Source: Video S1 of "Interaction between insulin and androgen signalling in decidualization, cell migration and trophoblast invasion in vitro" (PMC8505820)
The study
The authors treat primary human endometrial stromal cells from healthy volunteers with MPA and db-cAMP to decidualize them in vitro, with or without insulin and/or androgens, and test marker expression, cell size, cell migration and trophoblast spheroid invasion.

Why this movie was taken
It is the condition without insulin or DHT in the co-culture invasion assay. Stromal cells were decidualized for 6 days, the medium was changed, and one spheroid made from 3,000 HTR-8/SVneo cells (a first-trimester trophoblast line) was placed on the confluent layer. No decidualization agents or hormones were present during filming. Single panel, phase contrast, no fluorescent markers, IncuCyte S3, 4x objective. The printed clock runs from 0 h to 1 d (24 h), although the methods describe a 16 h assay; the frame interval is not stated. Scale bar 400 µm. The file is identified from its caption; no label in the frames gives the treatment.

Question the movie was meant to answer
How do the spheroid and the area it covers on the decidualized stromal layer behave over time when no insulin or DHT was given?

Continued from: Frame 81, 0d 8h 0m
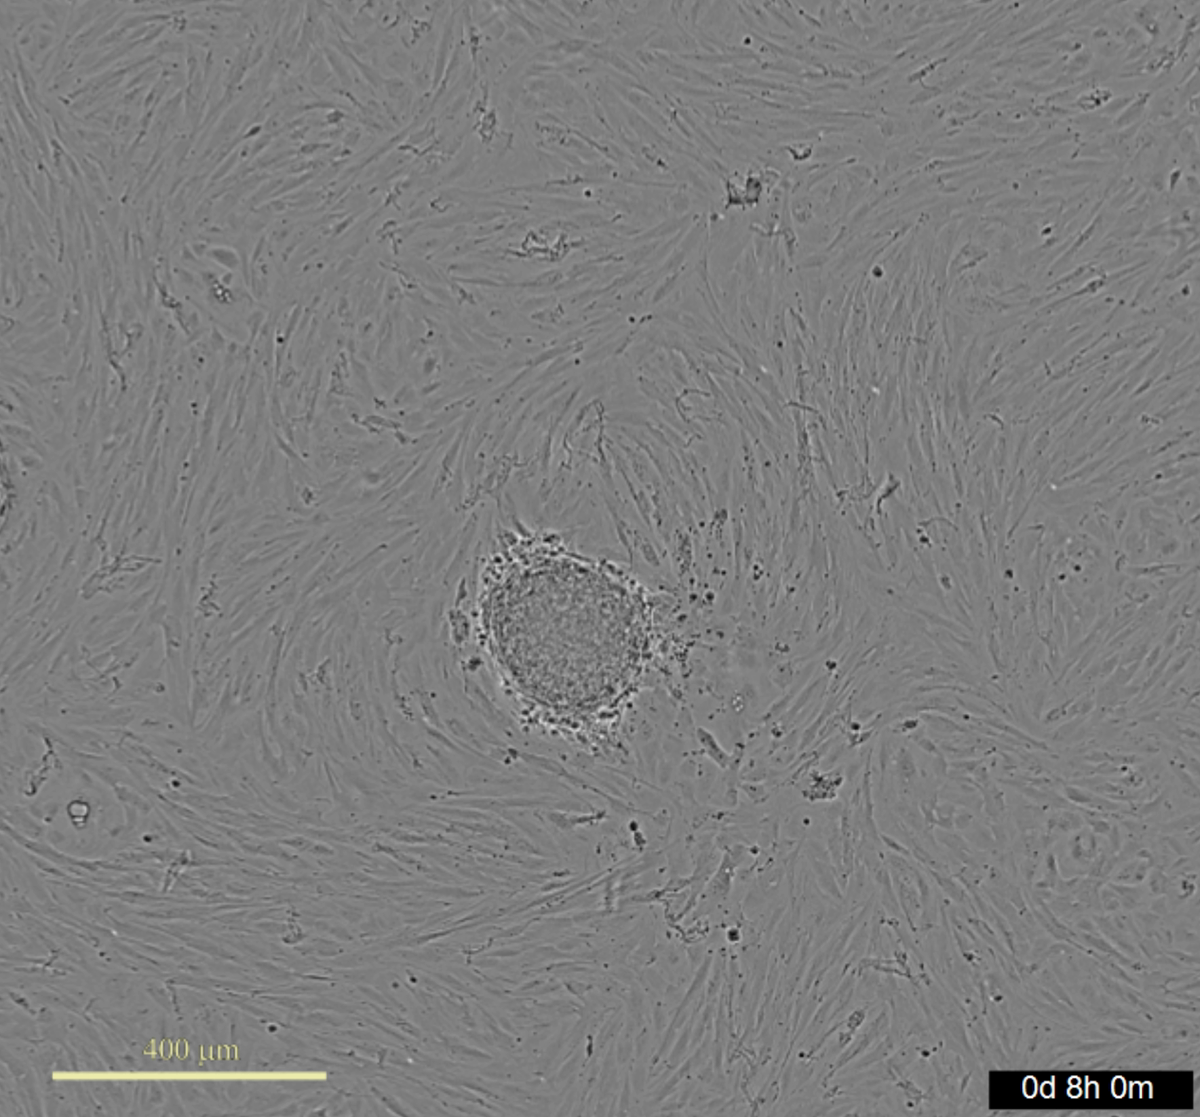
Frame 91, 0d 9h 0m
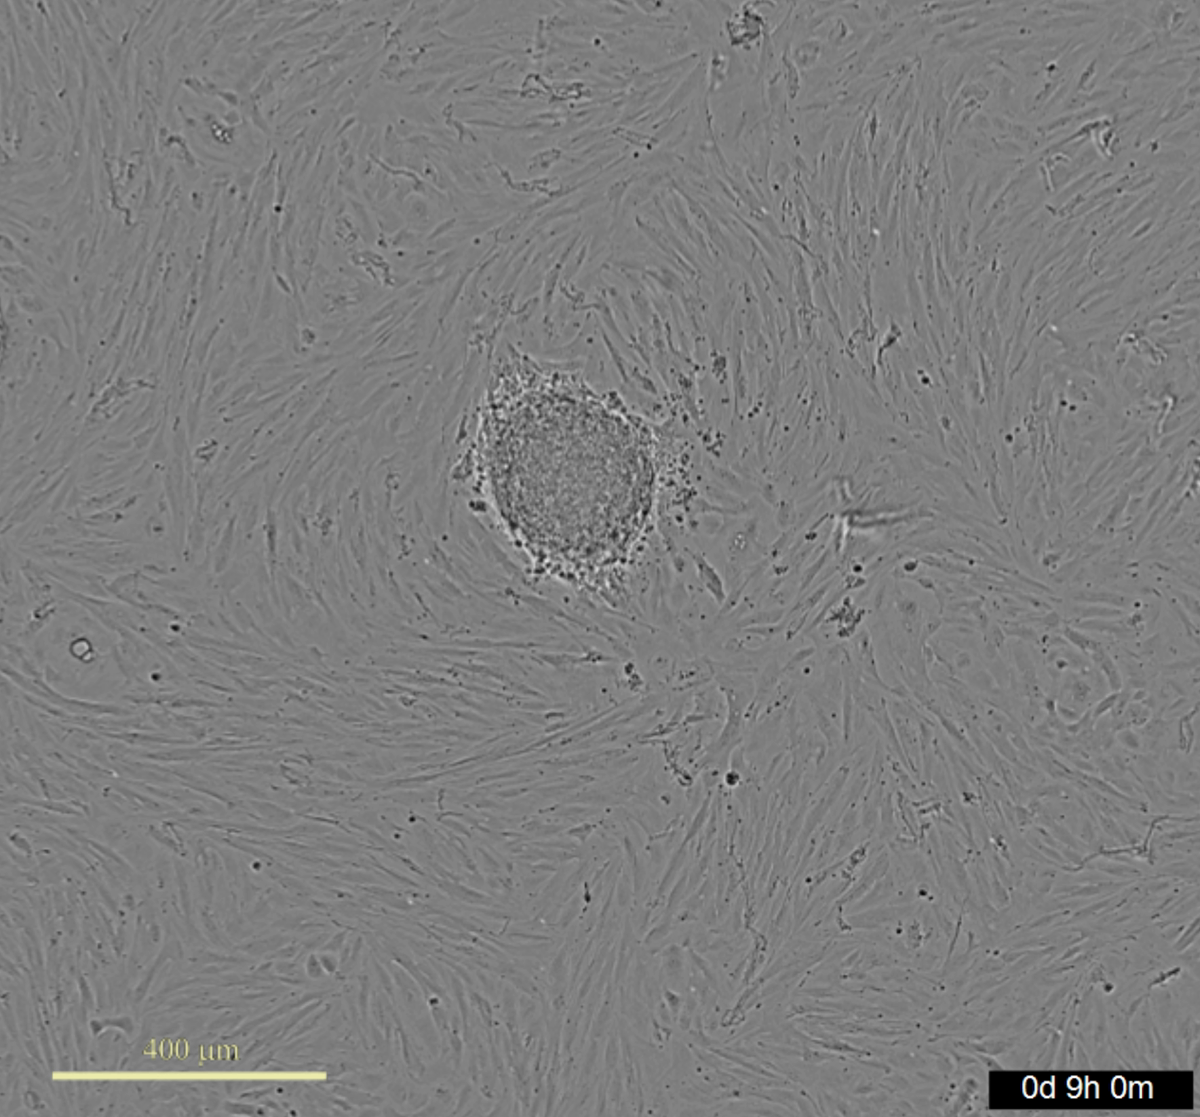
The trophoblasts are probably continuing to spread as a cohesive mass, but slowly. The spheroid kept its place among stromal landmarks while the whole field shifted, and its dense centre widened only slightly, from about 230 to 240 µm. The boundary between core and fringe is less distinct, especially at the upper-left and lower edges, where the fringe reaches perhaps 10 µm further and now carries short, pointed, outward-directed shapes instead of mostly rounded bodies. This fits edge cells extending actin-driven protrusions onto the stroma as the dome lowers, although their cell bodies cannot be traced and no single cell has clearly crawled away.

The bodies beside the right margin still lie outside it, separated by a narrow strip, so the earlier reading that they had joined the fringe was probably wrong; they should not count as covered area. The stroma stays continuous up to the edge, again without visible retreat. Outgrowth therefore looks gradual and locally uneven.

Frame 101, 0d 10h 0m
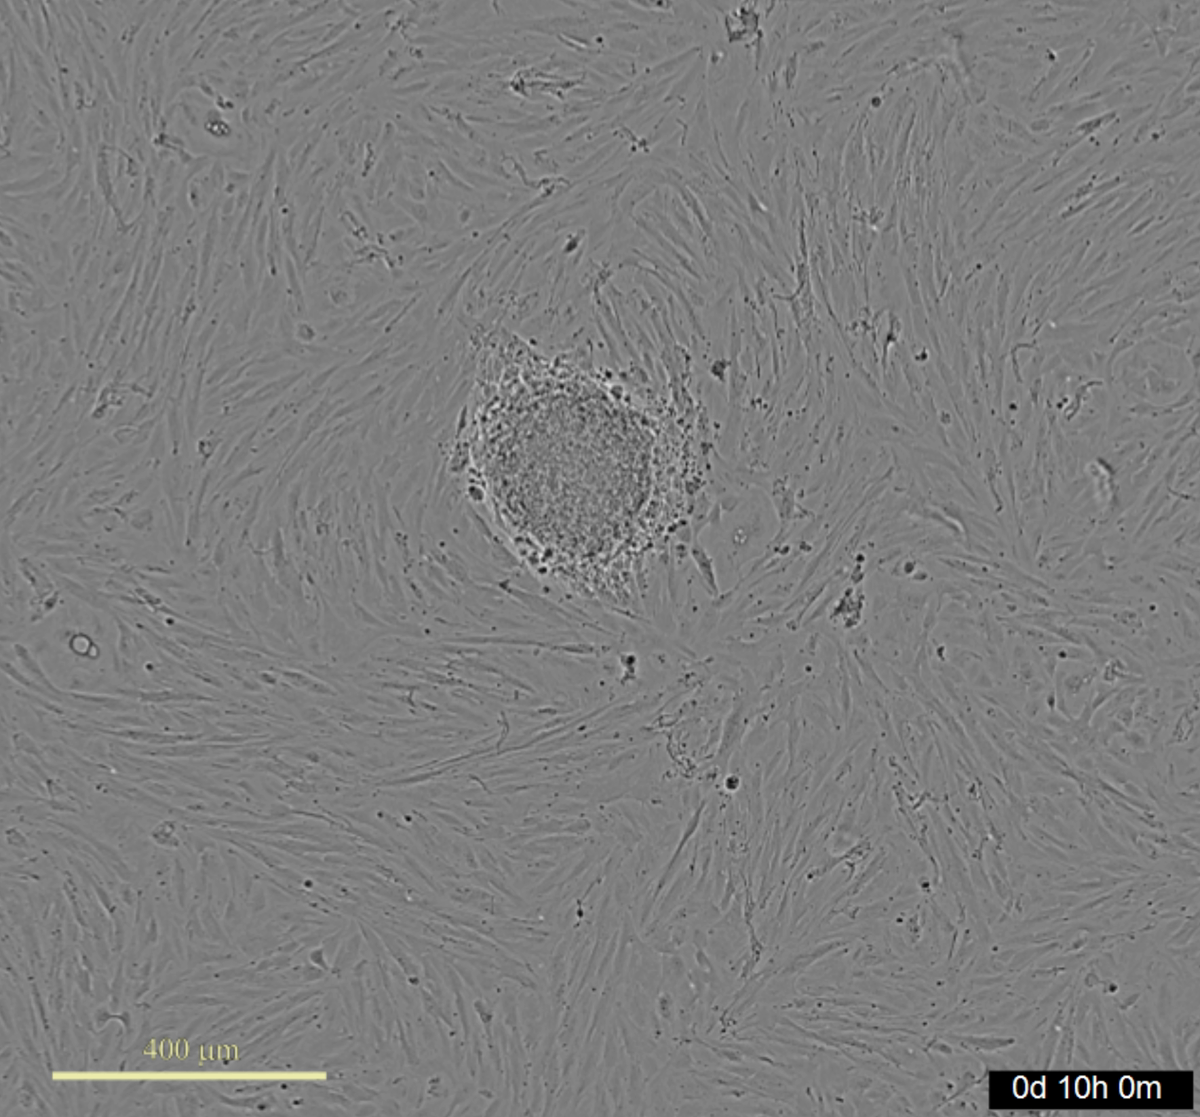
The trophoblasts are now spreading out of the ball more clearly, especially on its right flank. A textured fringe, continuous with the mass, fills the strip of stroma that was open an hour ago and reaches roughly 70 µm beyond the core. Because its centre stays in place and remains about 240 µm across, the added area comes mainly from the periphery. Edge cells are probably spreading by integrin grip and actin protrusion.

The small dark bodies that lay in front of this flank now sit in or along the fringe, so they should count as part of the covered area from here on. The outermost ones moved only about 20 µm, so the advance largely filled ground they already marked, perhaps because thin cells there were hard to see. Captured or shed material may still contribute. The fringe also extended modestly at the upper-left and lower edges.

The stroma opens no clearing, and a spindle-shaped cell beside the lower-right fringe stays close, again arguing against visible stromal retreat; the fringe could lie over or between these cells.

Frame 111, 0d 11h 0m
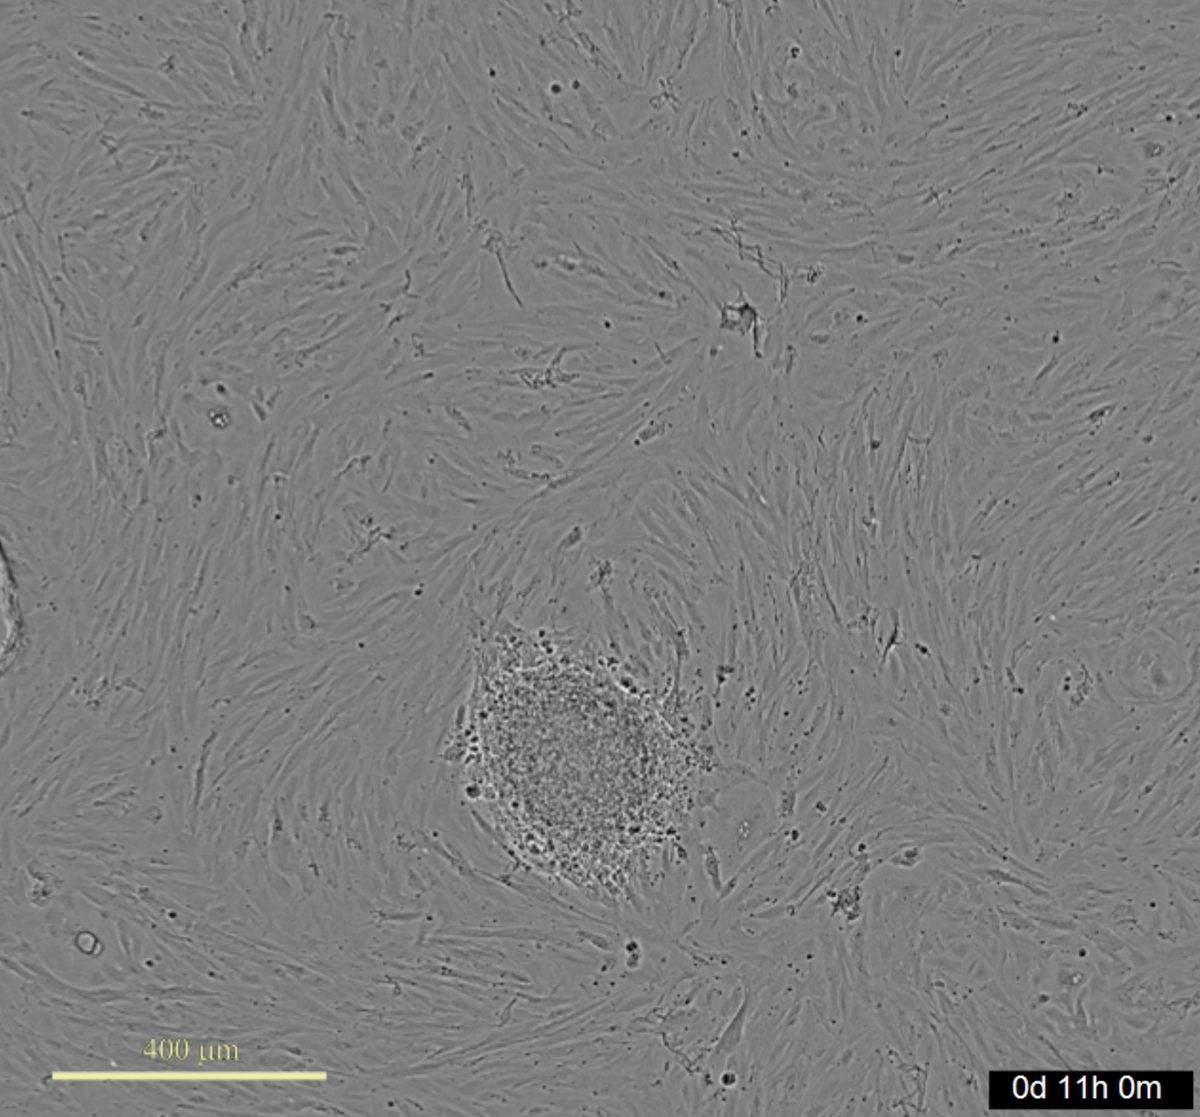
The trophoblast ball is probably collapsing into a lower, broader mound, with inner cells now spreading into the fringe laid down earlier. The densely textured region widened from about 240 to roughly 300 µm, mostly toward the right flank, and the bright border that separated core from fringe has largely gone. The outer limit of the covered area moved only by about 10 µm, so this hour redistributed cells inside the footprint more than it enlarged it. Edge cells gripping the stroma could pull the mass outward while weaker cell-cell adhesion lets the core lower. A focus change might also blur the border, since the whole field shifted by more than 400 µm, but the stroma looks similarly sharp.

The spheroid moved with its stromal landmarks, so it remains anchored. Bodies along the left and right margins largely kept their places, and no single trophoblast clearly crawls away. The stroma still opens no clearing, and the spindle-shaped cell at the lower-right stays close to the edge.

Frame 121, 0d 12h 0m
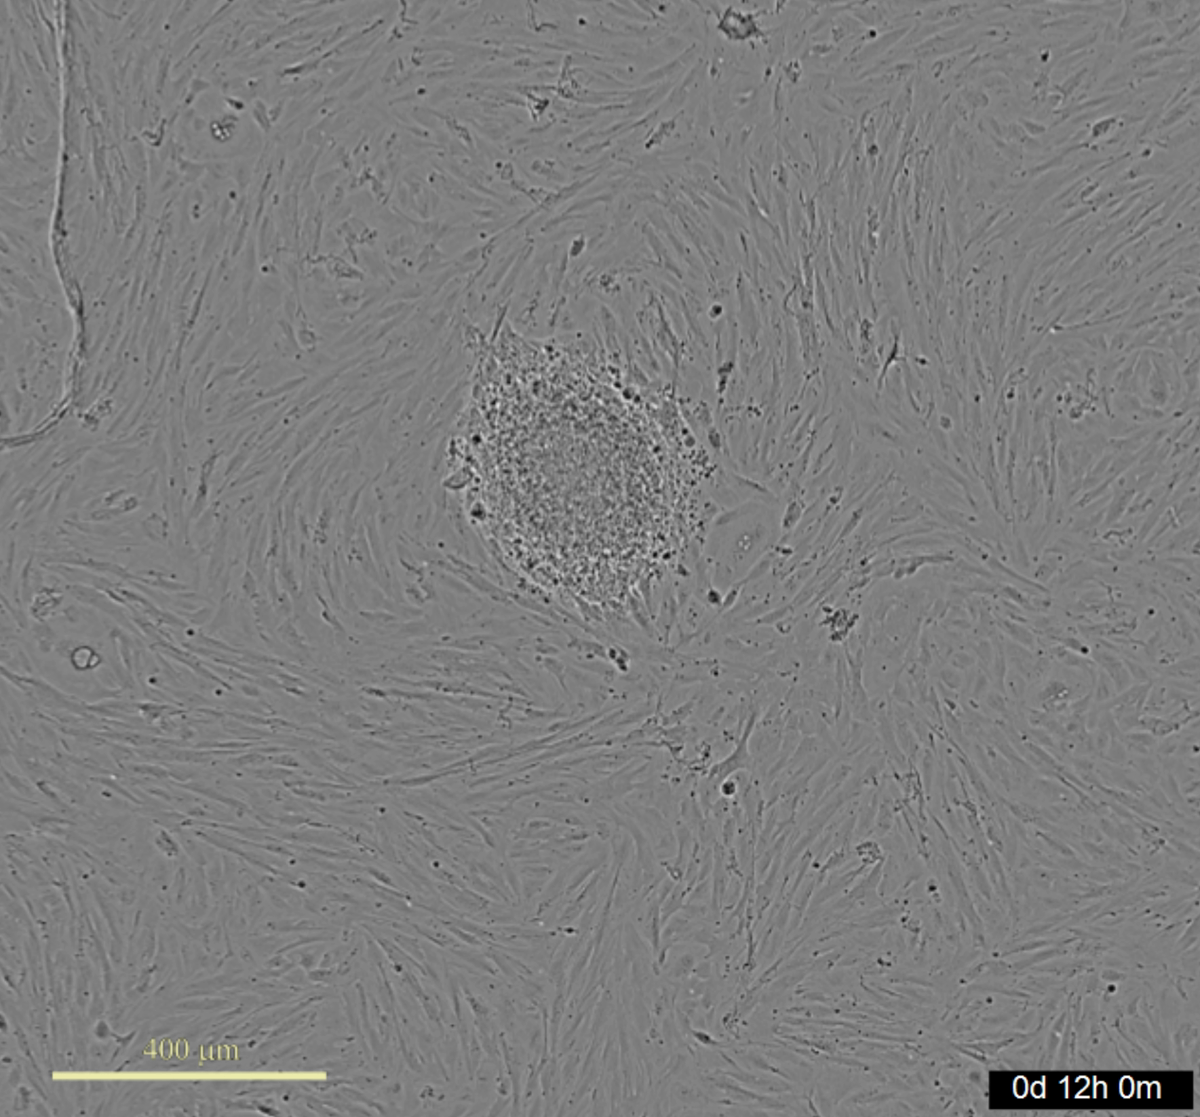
The trophoblast mound probably spread very little this hour, while some of its edge cells became more elongated. The densely textured region stays near 300 µm across and the whole covered area near 390 µm wide, so last hour's settling has not continued at that pace. At the lower edge, slender, tapered shapes now point outward, and a few spikes at the upper-left reach perhaps 20 µm further. This fits cells switching from rounded to polarised, with actin-driven protrusions gripping the stroma, though stromal cells emerging from under the fringe could look similar.

An elongated body now lies against the right flank, either a trophoblast leaving or a loose cell that has settled there. The spindle-shaped cell near the lower-right edge now appears as a compact, dark body close to the same spot, so it may have rounded up or died, or been hidden by debris.

The mound still moves with its stromal landmarks despite another large field shift, so it remains anchored, and no clearing opens in the stroma.

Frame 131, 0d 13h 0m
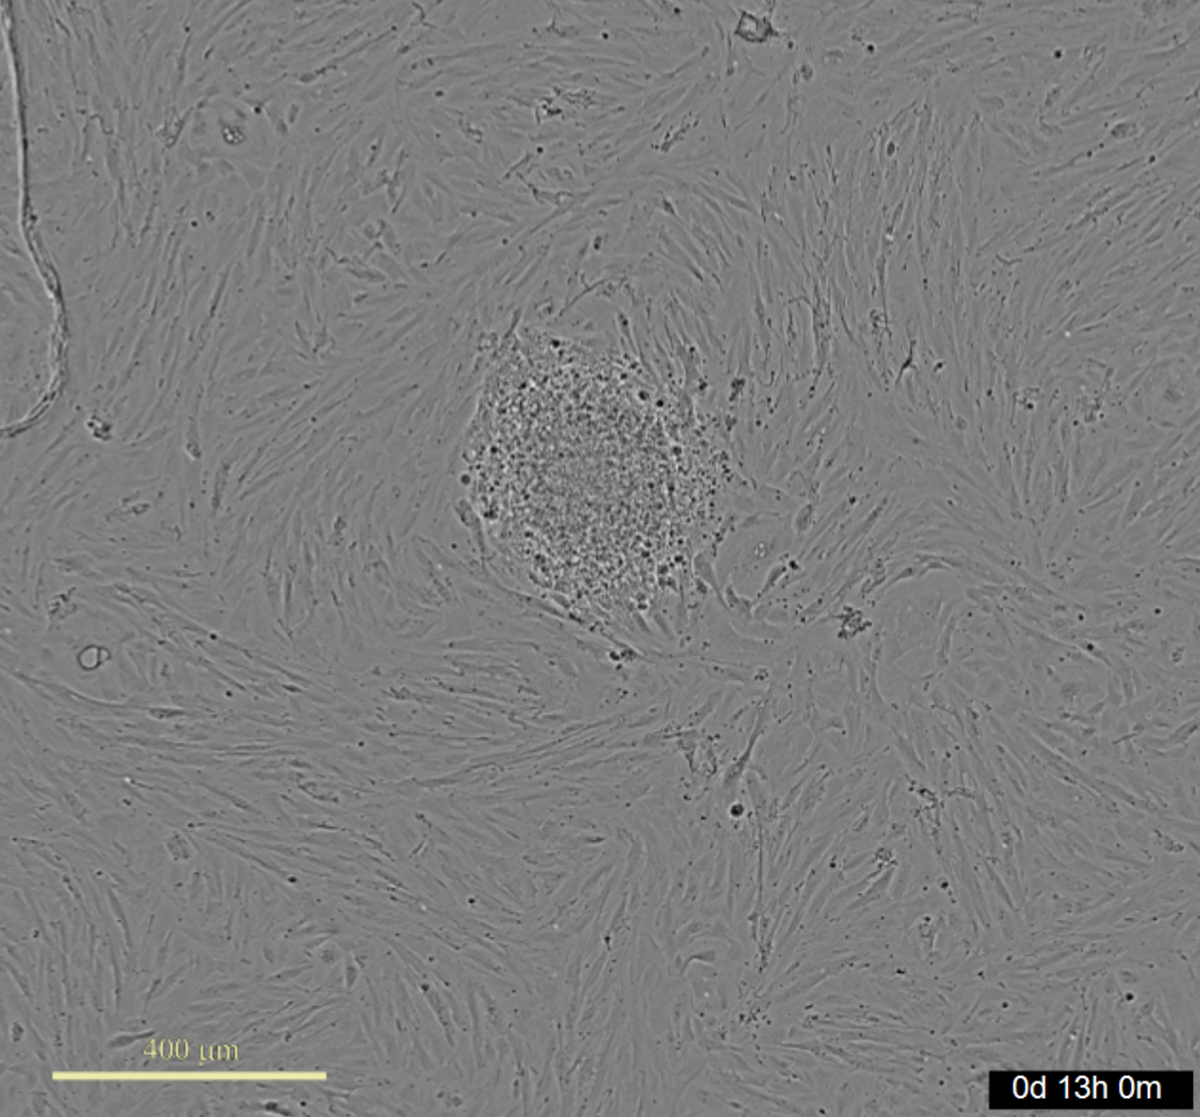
The trophoblast mound is still evening out internally and has begun spreading along one axis. Its width holds nearly steady at about 390-400 µm, but it lengthened by roughly 15-20 µm, so covered area rose by up to a tenth. Coarse, separate cell texture now reaches more uniformly from the centre into the fringe. This fits the core sinking and its cells loosening and pushing the ends outward, although a focus change could also coarsen the texture.

At the lower-right flank, a slender, tapered cell now points outward from the margin. It may be a trophoblast beginning to leave by polarised crawling, but a stromal cell emerging from beneath the fringe would look the same. The tapered shapes along the lower edge persist, so they are not passing debris. On the left flank, an elongated cell with a thin tail lies along the margin where rounded bodies sat before, perhaps one of them spreading.

Close to where the compact dark body lay beyond the lower-right edge, an elongated cell is visible again, which makes my earlier suggestion of death less likely. The stroma stays continuous around the mound.

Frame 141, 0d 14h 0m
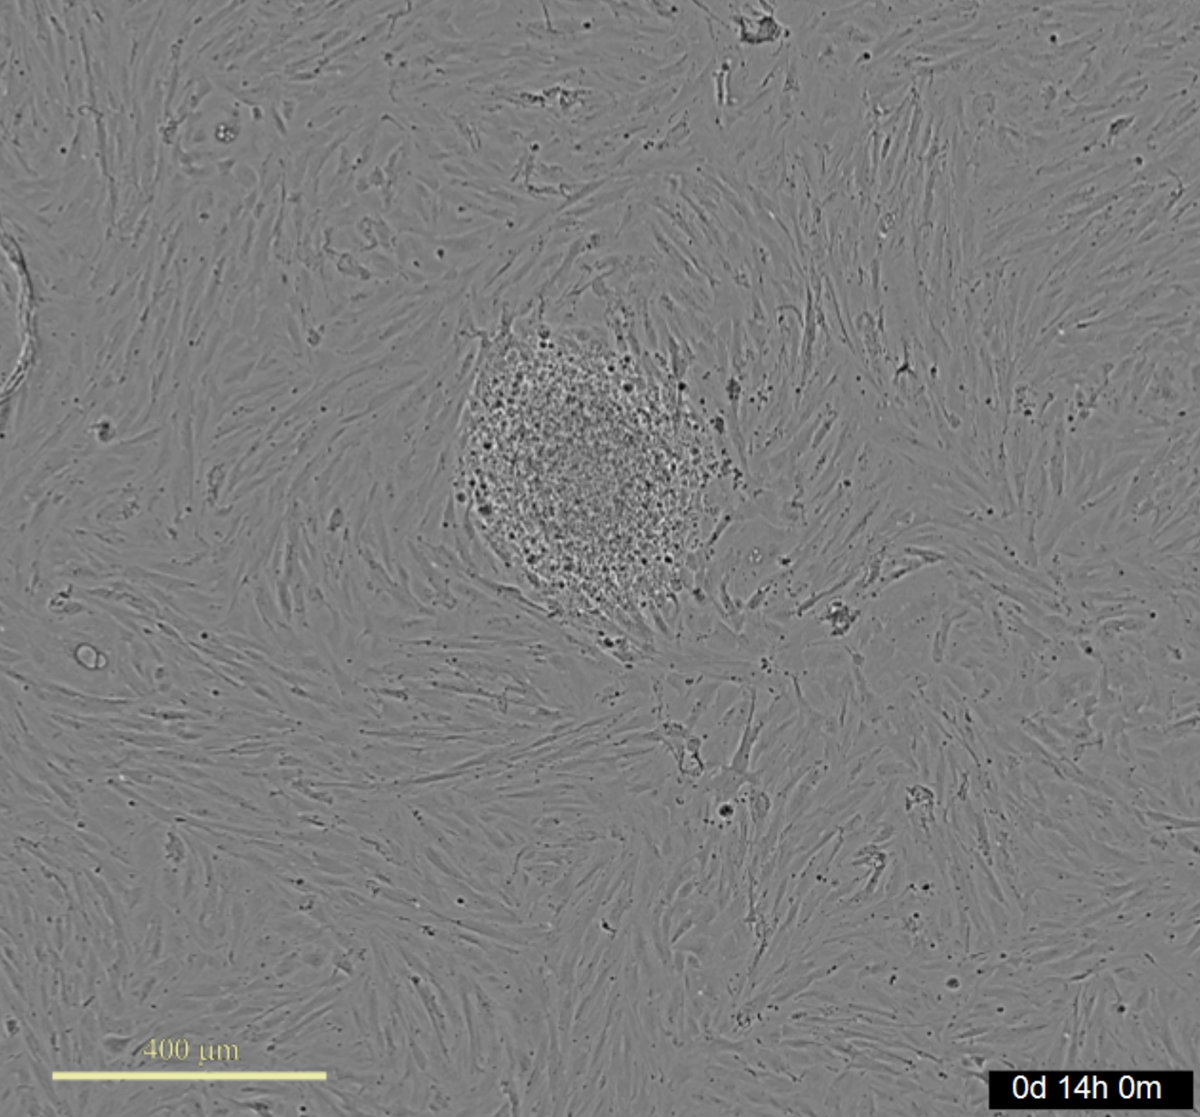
The trophoblast mound is still spreading, mainly at its two ends, while its cells loosen within it. Its width stays near 390-400 µm, but its length grew by about 20-30 µm to roughly 460 µm, adding about a twentieth to the covered area. It moves with the stromal landmarks, so the mass is still anchored. Toward the margin the texture is more open, with dark, separate grains, while the centre stays finer and denser. This fits weaker cell-cell adhesion and thinning at the edge ahead of the core, though focus or shed fragments could also produce grains.

At the upper-left margin, a branched projection reaches perhaps 15 µm further, from actin-driven protrusion or possibly a stuck fragment, and tapered shapes persist along the lower edge. The slender cell at the lower-right flank can no longer be followed clearly, nor can the tailed cell on the left. My reading of the former as a trophoblast beginning to leave is therefore weaker; it may have retracted, turned or been hidden.

The stroma remains confluent right up to the mound, so its cells are not visibly giving way.

